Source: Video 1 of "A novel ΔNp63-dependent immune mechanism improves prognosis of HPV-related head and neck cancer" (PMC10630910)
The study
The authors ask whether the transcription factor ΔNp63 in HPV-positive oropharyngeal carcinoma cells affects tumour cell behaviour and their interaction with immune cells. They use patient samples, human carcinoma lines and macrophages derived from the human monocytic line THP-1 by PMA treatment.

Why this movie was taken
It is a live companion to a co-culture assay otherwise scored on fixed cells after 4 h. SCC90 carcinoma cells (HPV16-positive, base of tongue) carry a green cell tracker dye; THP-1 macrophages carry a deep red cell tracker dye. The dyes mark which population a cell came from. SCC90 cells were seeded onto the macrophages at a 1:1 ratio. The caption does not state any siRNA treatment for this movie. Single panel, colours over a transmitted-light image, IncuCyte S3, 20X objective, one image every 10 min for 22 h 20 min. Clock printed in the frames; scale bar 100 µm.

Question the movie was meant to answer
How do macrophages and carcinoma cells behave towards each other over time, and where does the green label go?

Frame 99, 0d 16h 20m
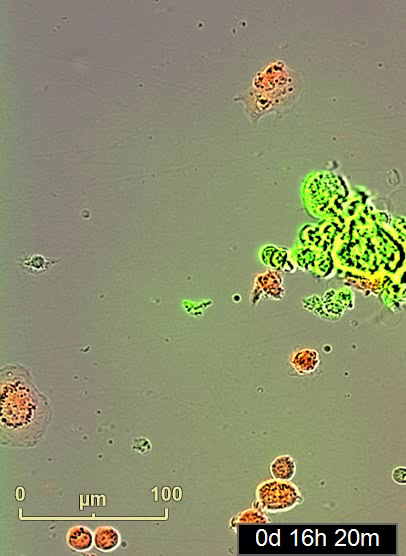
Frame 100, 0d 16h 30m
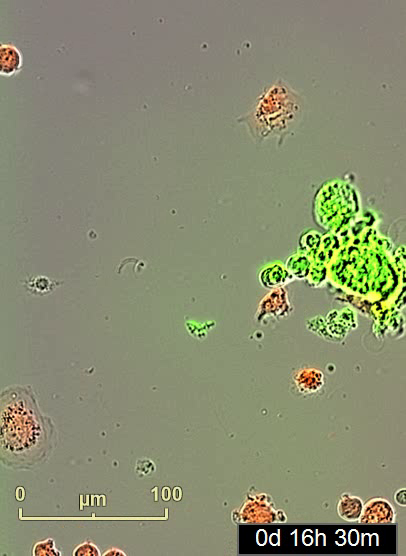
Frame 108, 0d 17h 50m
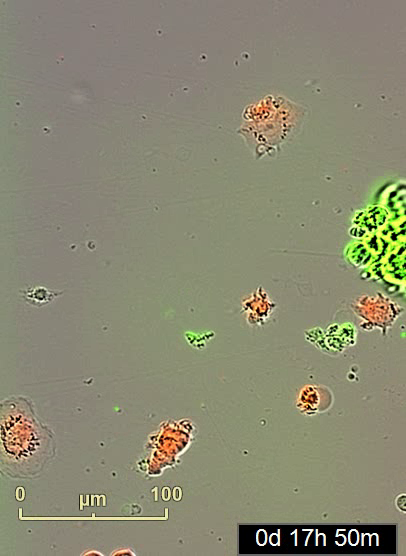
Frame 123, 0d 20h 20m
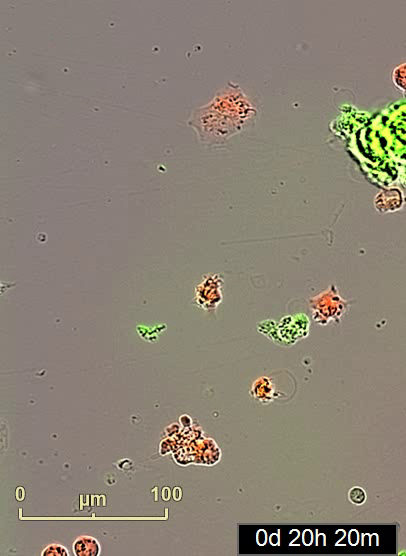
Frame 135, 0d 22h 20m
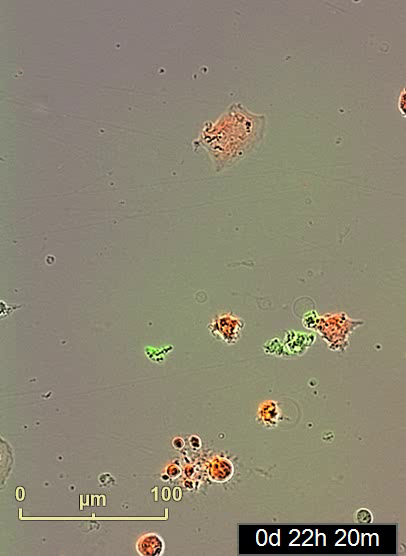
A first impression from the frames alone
A fine straight strand links the dish to the island edge, lengthens as the island recedes, then slowly shortens after separation. The notes do not mention this structure. A thin line is visible from about 17h10 and reaches the island edge at 17h50-19h40. Its far end keeps a constant position relative to the bright stuck carcinoma body, so it looks fixed to the dish. It seems longest at 19h40-20h20 (roughly 65-70 µm by eye). By 20h20 the island has moved off, the near end carries a small loop or knob, and a second short thin segment rises from there. The line is clearly shorter at 21h0, 21h40 and 22h20 (roughly 20 µm). A retraction fibre or membrane tether drawn from a carcinoma cell, with a terminal vesicle, would fit. Shortening over 2 h is far slower than elastic recoil, so active retraction, peeling, or a small cell fragment moving along the strand are alternatives. It could be a residual anchor that affects how the island turns.

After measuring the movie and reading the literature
Cut-off tumour-cell thread slowly shortens toward its anchor
In one event, a tumour-cell clump pulls away from the dish and draws out a straight thread about 70 µm long; after the clump lets go, a knob at the free end creeps toward the dish anchor over two hours, leaving at most a much fainter thread behind it.

This is one strand in one movie, and what drives its shortening could not be tested. The strand itself is real. With frames aligned on fixed debris, its place is empty before the tumour-cell island arrives: contrast on the later path is at most 0.6 grey levels in frames 45-82, against 6-8 in frames 123-126. Scratches on the dish lie elsewhere and do not move.

It begins at 17h00, one frame earlier than reported. A green carcinoma cell on an arm of the island had come down near the spot; as it was pulled back, a thin line appeared between it and a point on the dish. That point stays put while the rest of the line swings with the island, from +4.9° at frame 108 to -6.0° at frame 122. A line stuck along the dish could not sweep like that, so it was probably held in tension between a dish anchor and the island. It grew to about 70 µm.

Between 20h10 and 20h20 the island let go. A knob lay 73.5 µm from the anchor, and a separate short piece stayed behind on the dish. The knob then approached to about 12 µm in 2 h, at a mean of 0.51 µm/min and unevenly. The line ahead of it kept its contrast.

Two measurements limit the story. A faint thread trails behind the knob, at a third or less of the strand's contrast, and nears background by the end. And the knob does not grow. So the strand is not shown to be wound up into the knob. The knob may be a moving boundary between a thick and a thin part, still tied on its right, or a fragment travelling along the thread.

The best reading is a retraction fibre from a carcinoma cell, released at the island end. Its origin is inferred from where it starts, as no dye is detectable. The pace is too slow for free elastic recoil; braked tension is slightly favoured over active contraction. Nothing shows that the strand steers the island.

The paper uses the movie only for phagocytosis, and its co-culture figures and supplements show no strands. Threads drawn out by separating squamous carcinoma cells are well described (PMC5400557), as is beading of broken retraction fibres (PMC11473597). What remains is the ordered two-hour shortening of a released, dish-anchored thread: a new case of a known kind. A membrane dye, an F-actin label and a contraction inhibitor at one-minute intervals would decide the cause.

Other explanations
1. Plate scratch or loose fibre, under 3%: absent before, swings and shortens; true scratches do not move.
2. Focus or contrast effect, under 3%: the part ahead of the knob keeps its contrast while length falls.
3. Small motile fragment moving along the strand, about 20% as account of the shortening: raised because a faint thread persists behind the knob and the knob keeps its size. Against: thick strand contrast drops at least threefold once the knob has passed.
4. Macrophage protrusion or tunnelling-nanotube remnant, about 7%: the anchor is on bare dish about 50 px (34 µm) from the nearest macrophage, but that macrophage touched the carcinoma arm at frames 99-100.
5. Migrasome on a broken retraction fibre, about 20% as a label for the knob, compatible with the main reading: position fits, but here the knob travels about 60 µm and does not grow.
6. Matrix or mucus thread, about 10%: could be drawn out, swing and contract passively; no dye was detected that would exclude it.

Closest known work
NEAREST: PMC5400557 (opened). Squamous carcinoma cells make threads by keeping a progressively thinner membrane thread as cells dislodge (100% of over 1000 events); threads hover above the dish, mean 77 µm in one line, with actin and tubulin. Same: drawn-out straight thread of this length from this cancer type. Differs: joins two cells; the passages read do not follow a severed piece.
PMC11473597 (opened at passages): broken retraction fibres bead into 50-250 nm retractosomes within minutes; migrasomes form over hours at tips or junctions. Differs: no travel of one knob to the anchor described there.
PMC7693753 (opened at passages): filopodial tips cleaved, process retracts to the living cell in about 20 min. Differs: here the piece shortens away from the cells.
PMC13578904, PMC8960877 (opened at passages): actin in tethers joined to cells can contract, or twist and shorten, them; possible motors only.
PMC11906356 (opened at passages): blebbisomes, motile blebbing fragments about 10 µm; no blebbing seen here.
PMC9950420 (opened at passages): migrasome swelling.
PMC9525614 (retractosome original): not available.
LEFT AS NEW: only the ordered two-hour shortening of a released, dish-anchored thread, n = 1.

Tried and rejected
Scratch, focus change and field jump: tested, rejected. Dye on the strand: none detectable. My own claim that nothing is left behind the knob: withdrawn, a fainter thread persists. My own claim that the knob gathers the strand's material: not supported, it does not grow. Threshold length is noisy where debris or compression cuts the line. The first slope fit after frame 127 locked onto the faint trailing line or background; a fit limited to the part ahead of the knob replaced it. Local re-registration gave low correlation, so only gross angle changes are used. A knob-detector jump at frame 131 was fixed by a constrained search. The last literature search was refused, so absence from print is not claimed.

